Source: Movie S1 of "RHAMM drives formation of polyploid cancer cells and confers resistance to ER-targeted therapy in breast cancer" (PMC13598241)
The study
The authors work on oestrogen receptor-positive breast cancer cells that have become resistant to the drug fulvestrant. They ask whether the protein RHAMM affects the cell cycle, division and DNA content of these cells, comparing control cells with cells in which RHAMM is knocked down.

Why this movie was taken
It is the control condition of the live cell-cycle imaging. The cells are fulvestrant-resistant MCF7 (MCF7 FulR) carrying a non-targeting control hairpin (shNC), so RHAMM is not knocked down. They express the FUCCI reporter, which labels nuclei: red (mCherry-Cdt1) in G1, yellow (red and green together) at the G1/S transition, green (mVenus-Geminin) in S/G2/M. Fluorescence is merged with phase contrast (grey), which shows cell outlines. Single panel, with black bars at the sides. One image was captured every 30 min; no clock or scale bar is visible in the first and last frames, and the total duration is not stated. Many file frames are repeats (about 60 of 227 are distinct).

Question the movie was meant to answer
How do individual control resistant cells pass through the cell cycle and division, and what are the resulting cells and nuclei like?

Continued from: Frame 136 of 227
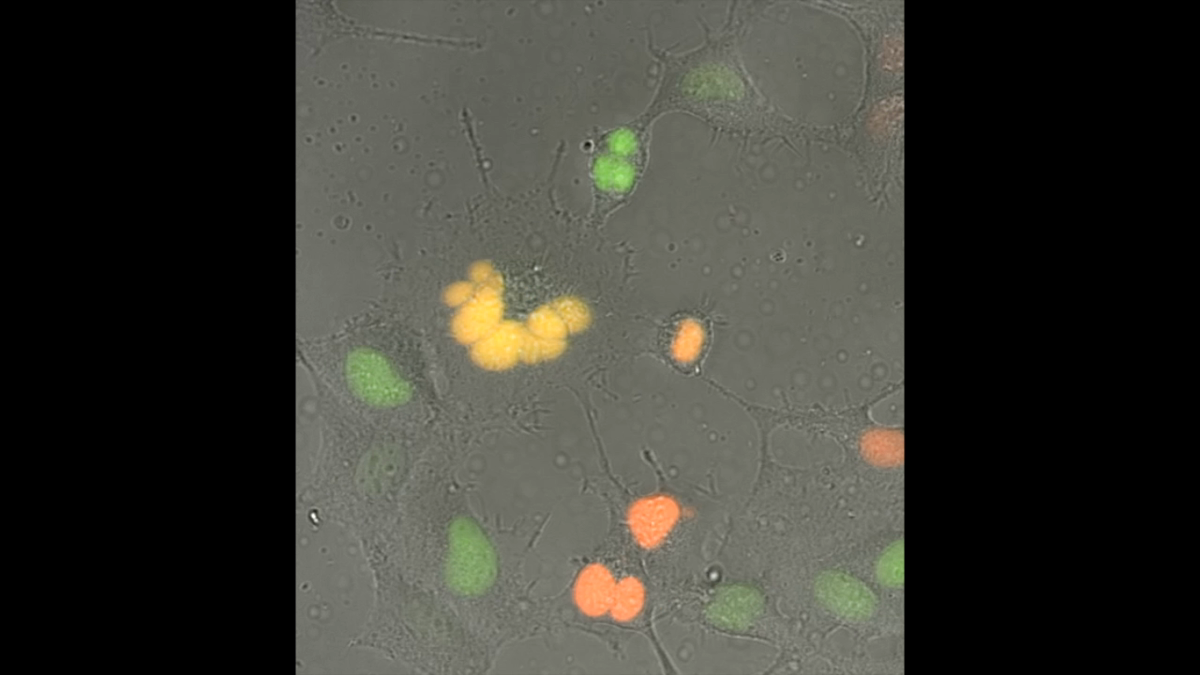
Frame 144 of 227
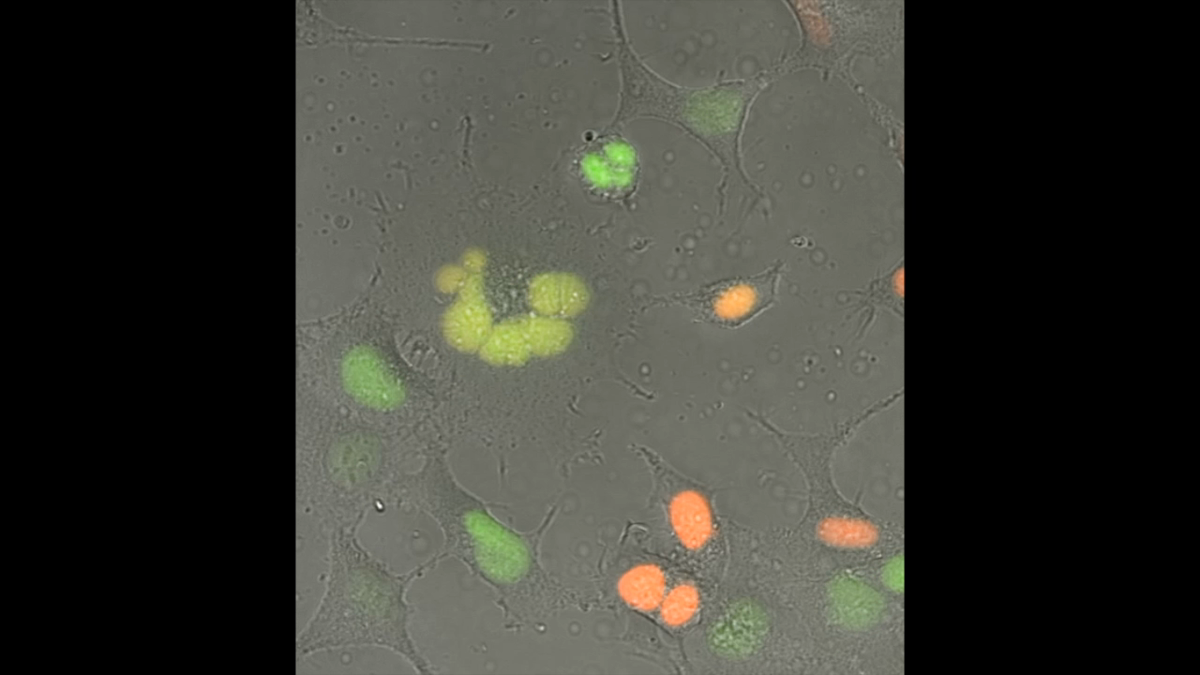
The merged multinucleate cell is now entering S phase in its main nuclei. Over two images (about 1 h), Cdt1 falls stepwise in all the large lobes together while Geminin remains, so replication-coupled destruction of Cdt1 is probably under way. The drop is slower and less complete than in the mononucleate cells, and the outermost small lobe still holds relatively more Cdt1, which supports a local lag in small nuclei despite shared cytoplasm. The lobes have also opened into more distinct groups around the granular centre.

The small double-positive cell has respread again, still holding strong Cdt1, so its contraction was once more not mitosis. The bilobed Geminin-positive cell has instead become rounder, its nucleus now three-lobed. Its Geminin has not spread through the cytoplasm, so envelope breakdown is not evident; it may be approaching mitosis or simply contracting as before.

The second trio remains in G1. Its mononucleate member has lost its long process toward the merged cell, and the probable micronucleus is barely visible, perhaps hidden against the main nucleus.

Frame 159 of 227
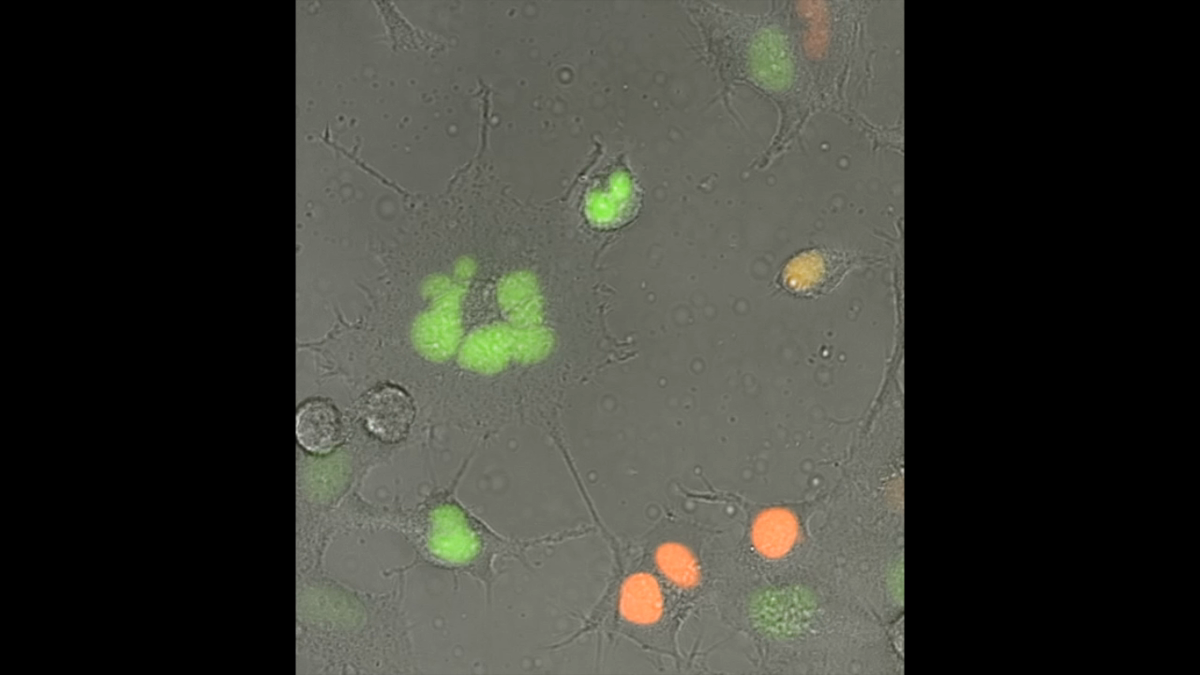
One presumed sister has completed an ordinary two-way division. Its Geminin spread through the fully rounded cell, showing envelope breakdown, and by the next image two rounded daughters had lost it, consistent with APC/C activation. Cdt1 has not yet accumulated, so they look unlabelled. The other sister, which entered S phase about one image later, has brighter Geminin and an indented nucleus but has not yet divided.

The merged multinucleate cell has finished entering S phase. Cdt1 cleared from the large lobes first and the small upper lobes an image or so later, so the lag was a delay, not a block; a single polyploid-like cell is probably now replicating all its nuclei.

The small double-positive cell, itself a daughter of the second abnormal division, is losing Cdt1 more slowly. The multilobed Geminin-positive cell stays contracted with Geminin nuclear, so its rounding was not mitosis. The other two members of the second trio are still in G1. The mononucleate one has moved away from the binucleate pair, further weakening re-fusion, and the small body reappeared beside its nucleus, supporting a micronucleus.

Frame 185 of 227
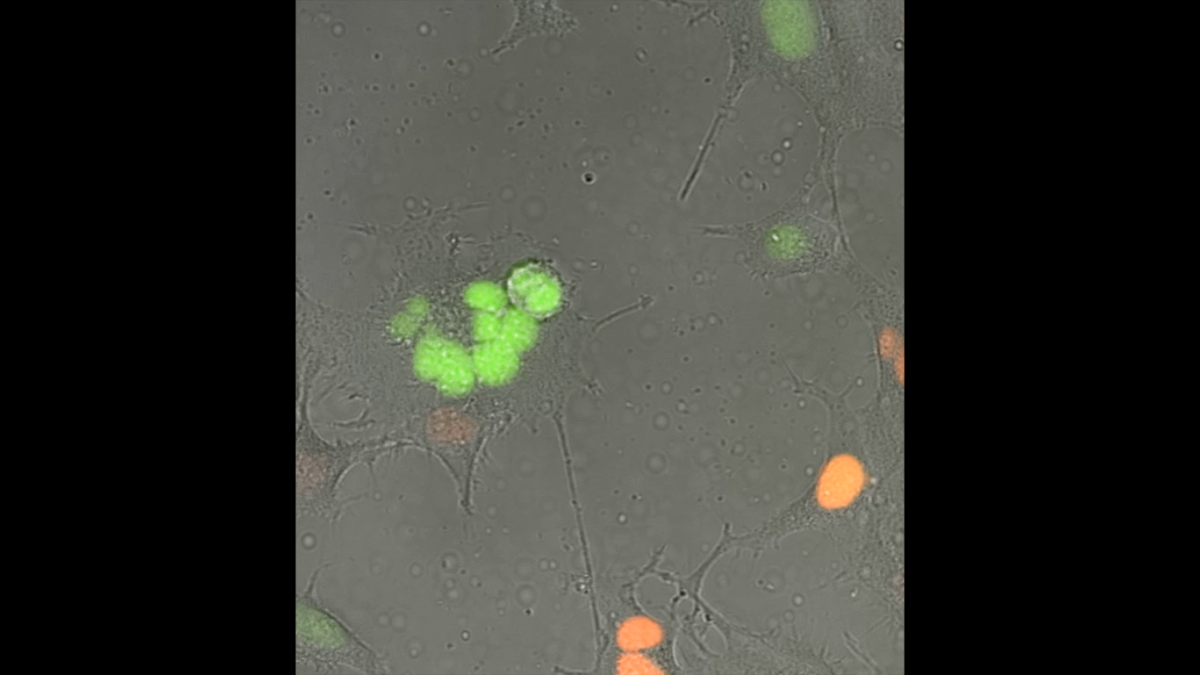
The second presumed sister has now completed an ordinary two-way division, about 1.5 h after the first. Its Geminin spread through the rounded cell, then disappeared by the next image as two unlabelled daughters formed. The Geminin-positive mononucleate cell near the second trio did the same later in this interval: it rounded with diffuse Geminin and half an hour later was two touching, unlabelled daughters. Ordinary bipolar mitosis is therefore working repeatedly around the merged cell. Two spread cells beside it, probably daughters of the sisters' divisions, now show faint Cdt1: early G1.

The merged cell keeps Geminin in every nucleus, but its small upper lobes are now clearly dimmer than the main ones. They were also dimmer in Cdt1 earlier, so thinner nuclei or focus could explain this as well as weak import. It has not divided.

The small double-positive cell finished losing Cdt1 within an hour and entered S phase. Of its sisters in the second trio, the mononucleate daughter is gaining Geminin at G1/S while the binucleate pair stays in G1; this separate timing argues against a shared cytoplasm.

The multilobed Geminin-positive cell has stayed rounded for about 3 h and has moved onto the merged cell. Its Geminin remains mostly clumped, so prolonged contraction or decline seems likelier than normal mitosis; engulfment is not shown.

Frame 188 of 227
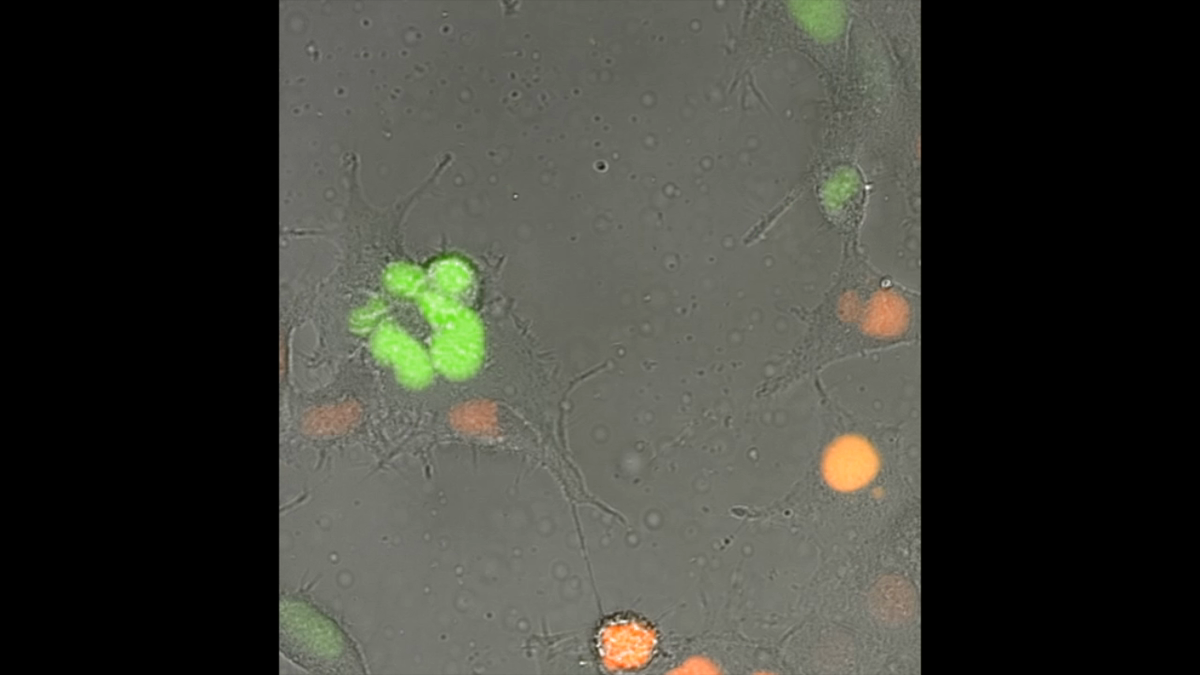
The second trio's binucleate daughter has probably rounded up while keeping Cdt1, which argues against mitosis and suggests stress or early death. A single contracted cell now lies where its two spread nuclei were. A second movie that overlaps this field (Movie S2) keeps the adjoining cells in view across this step: two neighbouring Cdt1-positive nuclei persist while the pair is replaced by the rounded cell. The framing jumps here, so more than 30 min may have passed and rates are unreliable.

The merged multinucleate cell remains in S/G2, still undivided, with strong Geminin in every nucleus. Its small upper lobes are brighter than before, but only across the jump and after staying flat for hours, so changed focus or nuclear shape is as likely as Geminin accumulation.

The two presumed newborn cells below it have gained Cdt1, supporting progression through G1 after ordinary division. The second trio's mononucleate daughter remains at G1/S; the small body beside its rounder nucleus is also labelled, again favouring a micronucleus. The rounded Geminin-positive cell still sits on the merged cell, undivided.

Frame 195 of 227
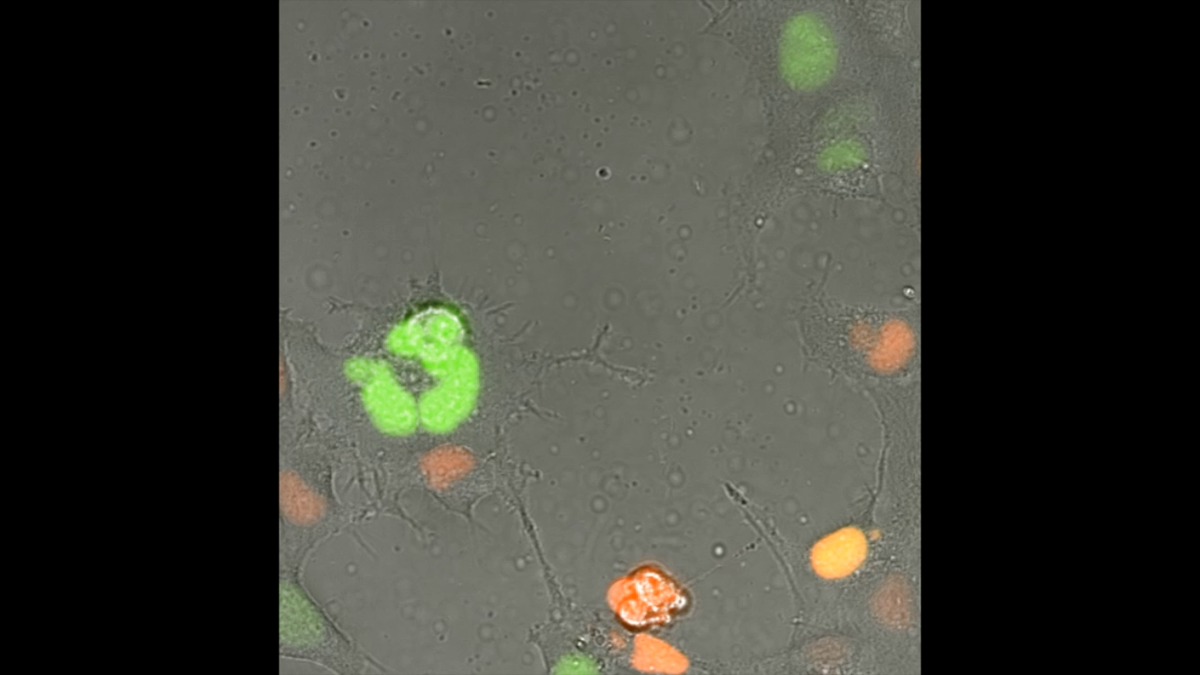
The second trio's binucleate daughter, already rounded, is now breaking into blebs, which makes death more likely than a passing contraction. Over two images (about 1 h) its fairly smooth outline becomes a cluster of bright-edged bulges, with Cdt1 signal spread through several of them. It shows no Geminin, so this is not mitosis. Apoptosis is the likely reading, with actomyosin driving the blebbing, but no death marker is present and other contracted cells here have respread. If it is dying, one product of the second multipolar division is being lost before it ever reached S phase.

The second trio's mononucleate daughter gains Geminin relative to Cdt1, so it is moving further through G1/S. Its nucleus becomes oval, and the small labelled body travels with it to its other side, again supporting a micronucleus.

The merged cell stays in S/G2, undivided, its nuclei closing more tightly around the granular centre. The rounded Geminin-positive cell now overlaps its upper lobe, but contact does not show engulfment. The presumed newborn cells below continue through G1.

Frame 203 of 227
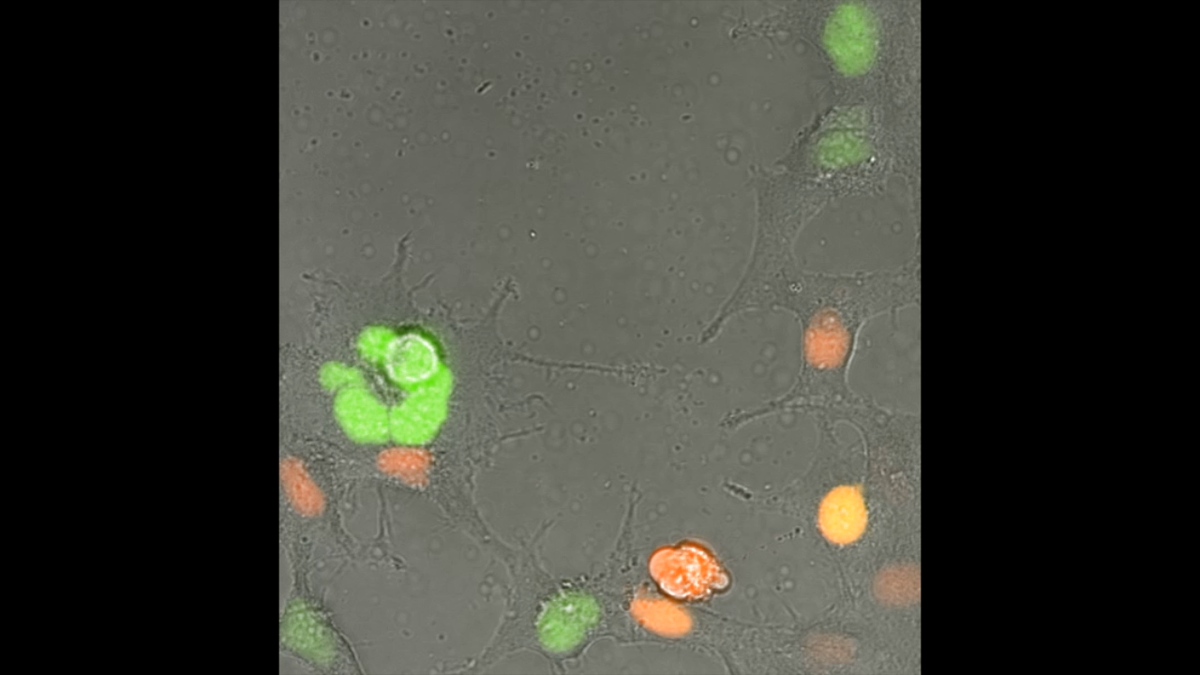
The blebbing Cdt1-positive binucleate daughter is not recovering, which keeps death the favoured reading. Over about 1 h its separate blebs draw into a more compact body with grainy Cdt1 signal, while a fine beaded thread still tethers it toward the neighbouring process. It has neither respread nor visibly broken apart, so apoptosis remains unproven. The spread cell touching it shifts slightly toward double labelling, so it may be starting G1/S.

The second trio's mononucleate daughter stays double-positive as its nucleus rounds up. The small body now sits against that nucleus, so a micronucleus or a nuclear bud fits.

The merged cell remains in S/G2 with strong Geminin and no rounding or division. Its upper-left lobe stands clear again as the rounded Geminin-positive cell slides toward the right limb of the arc. That rounded cell is now smoother and more circular, which fits contraction or decline; entry into the merged cell is possible, but overlap cannot show it. The two presumed newborn cells below continue through G1.

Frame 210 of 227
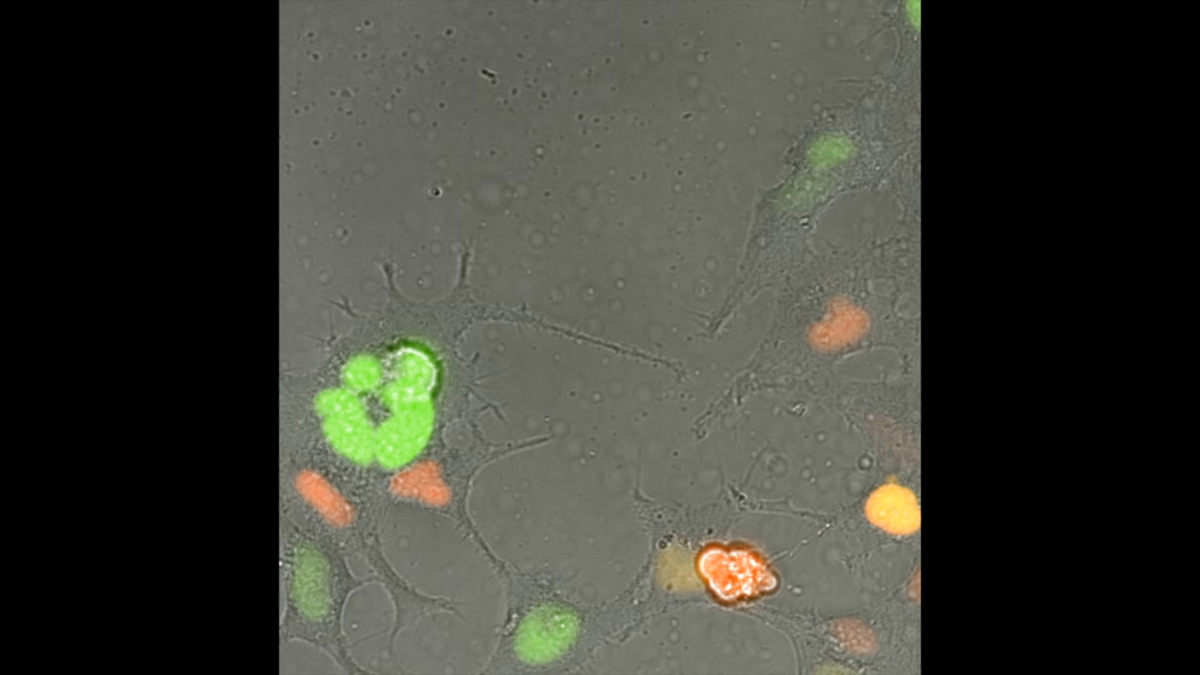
The spread cell beside the blebbing cell has begun S phase. Over about 1 h its Cdt1 falls in two steps, leaving a dim double-positive nucleus, as expected when replication-coupled degradation clears Cdt1 before Geminin has built up. The second trio's mononucleate daughter, although it gained Geminin much earlier, still holds strong Cdt1, with the small body against its nucleus. Its prolonged G1/S state resembles that of the merged cell, so products of abnormal mitoses may enter S phase more slowly, but this is only a few cells.

The blebbing cell remains contracted and lobed, without respreading, so death is still likely but unproven. A thin beaded thread still links it to a neighbouring process.

The merged cell stays in S/G2, its Geminin-positive lobes now closing almost into a ring around the granular centre. The rounded cell above has lost part of its bright rim toward the right limb; it may be flattening or sinking in, but engulfment is not shown.

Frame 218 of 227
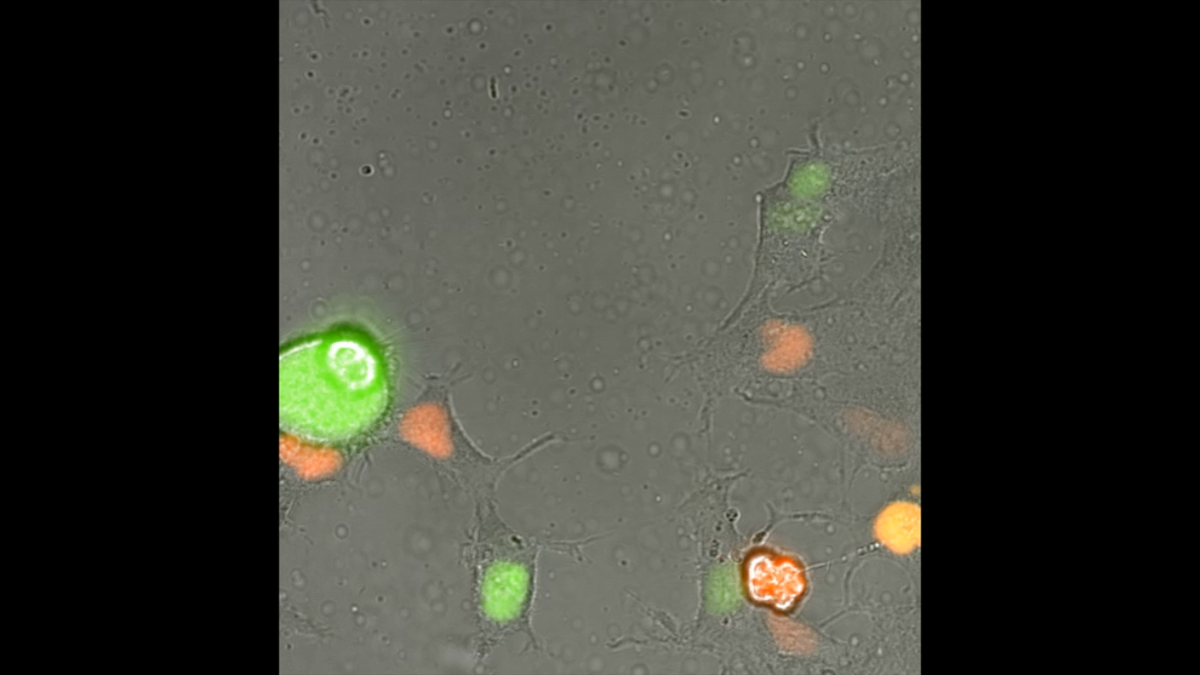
The merged multinucleate cell has finally entered mitosis, carrying its many nuclei into another division attempt. Within one image step (about 30 min) it went from spread, with separate Geminin-positive lobes, to a large rounded cell filled with Geminin and fringed by fine retraction fibres. Its nuclear envelopes have therefore broken down, and persistent Geminin places it before anaphase. One image earlier, the upper-left lobe had become dim and diffuse, perhaps through early rupture of a small nucleus, though a focus change is possible. Extra centrosomes could again make this division multipolar, but no outcome is visible yet.

The smaller rounded cell now lies within the outline of the mitotic cell as a bright-rimmed body. This fits a cell-in-cell structure better than before, though it could still be lying on top.

The spread cell beside the blebbing cell has finished clearing Cdt1 and holds faint Geminin, confirming S-phase entry. The blebbing cell stays contracted, and the second trio's mononucleate daughter remains double-positive.

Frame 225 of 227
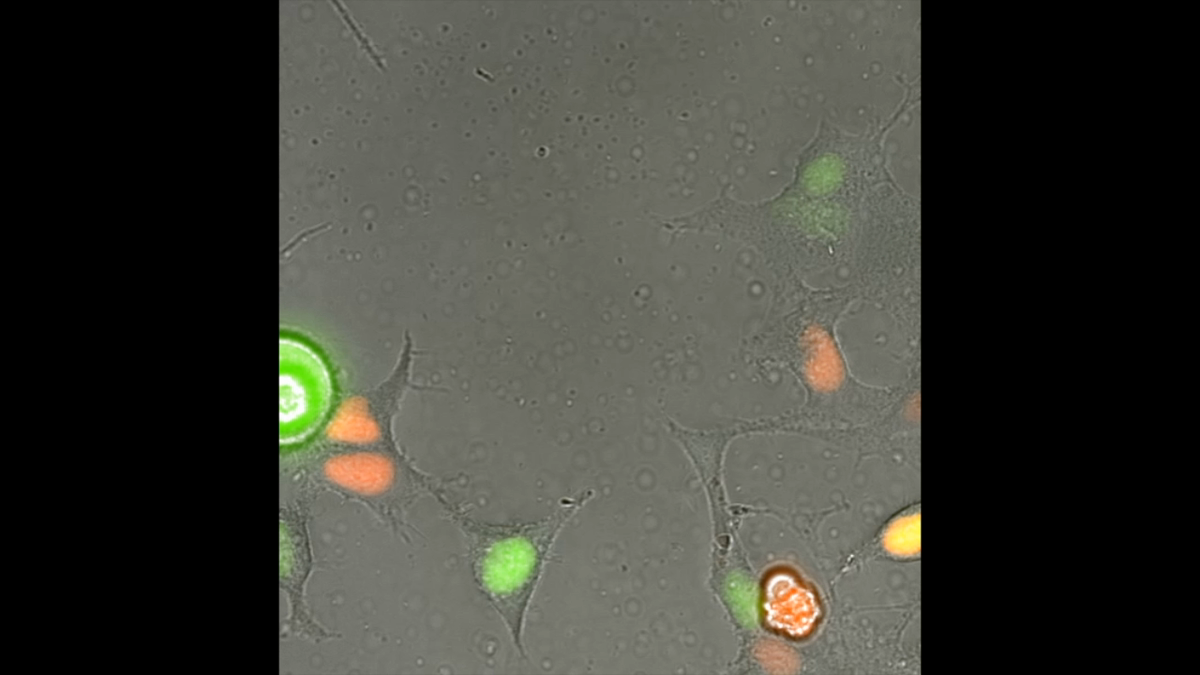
The merged multinucleate cell is being held in mitosis before anaphase. It has stayed rounded with strong Geminin over two further images (about 1 h), and the visible part, cut by the field edge, shows no cleavage. The ordinary mononucleate divisions here lost Geminin within about one image of rounding, whereas the two binucleate mothers kept it for about 1.5 to 2 h. The spindle checkpoint is probably delaying APC/C-Cdc20 while many chromosomes attach, perhaps to several poles. The bright-rimmed body now lies near the cell's centre, further favouring a cell-in-cell structure, although a small cell on top or refraction by the tall rounded cell could look similar.

The two presumed newborn cells have drawn together and remain in G1, both with Cdt1. The upper one looks slightly double-positive only on the side facing the mitotic cell, so this is probably glow from that cell. The second trio's mononucleate daughter elongates and gains Geminin relative to Cdt1, yet still has not cleared Cdt1. The mononucleate Geminin-positive cell contracted and respread without mitosis. The blebbing cell does not recover.

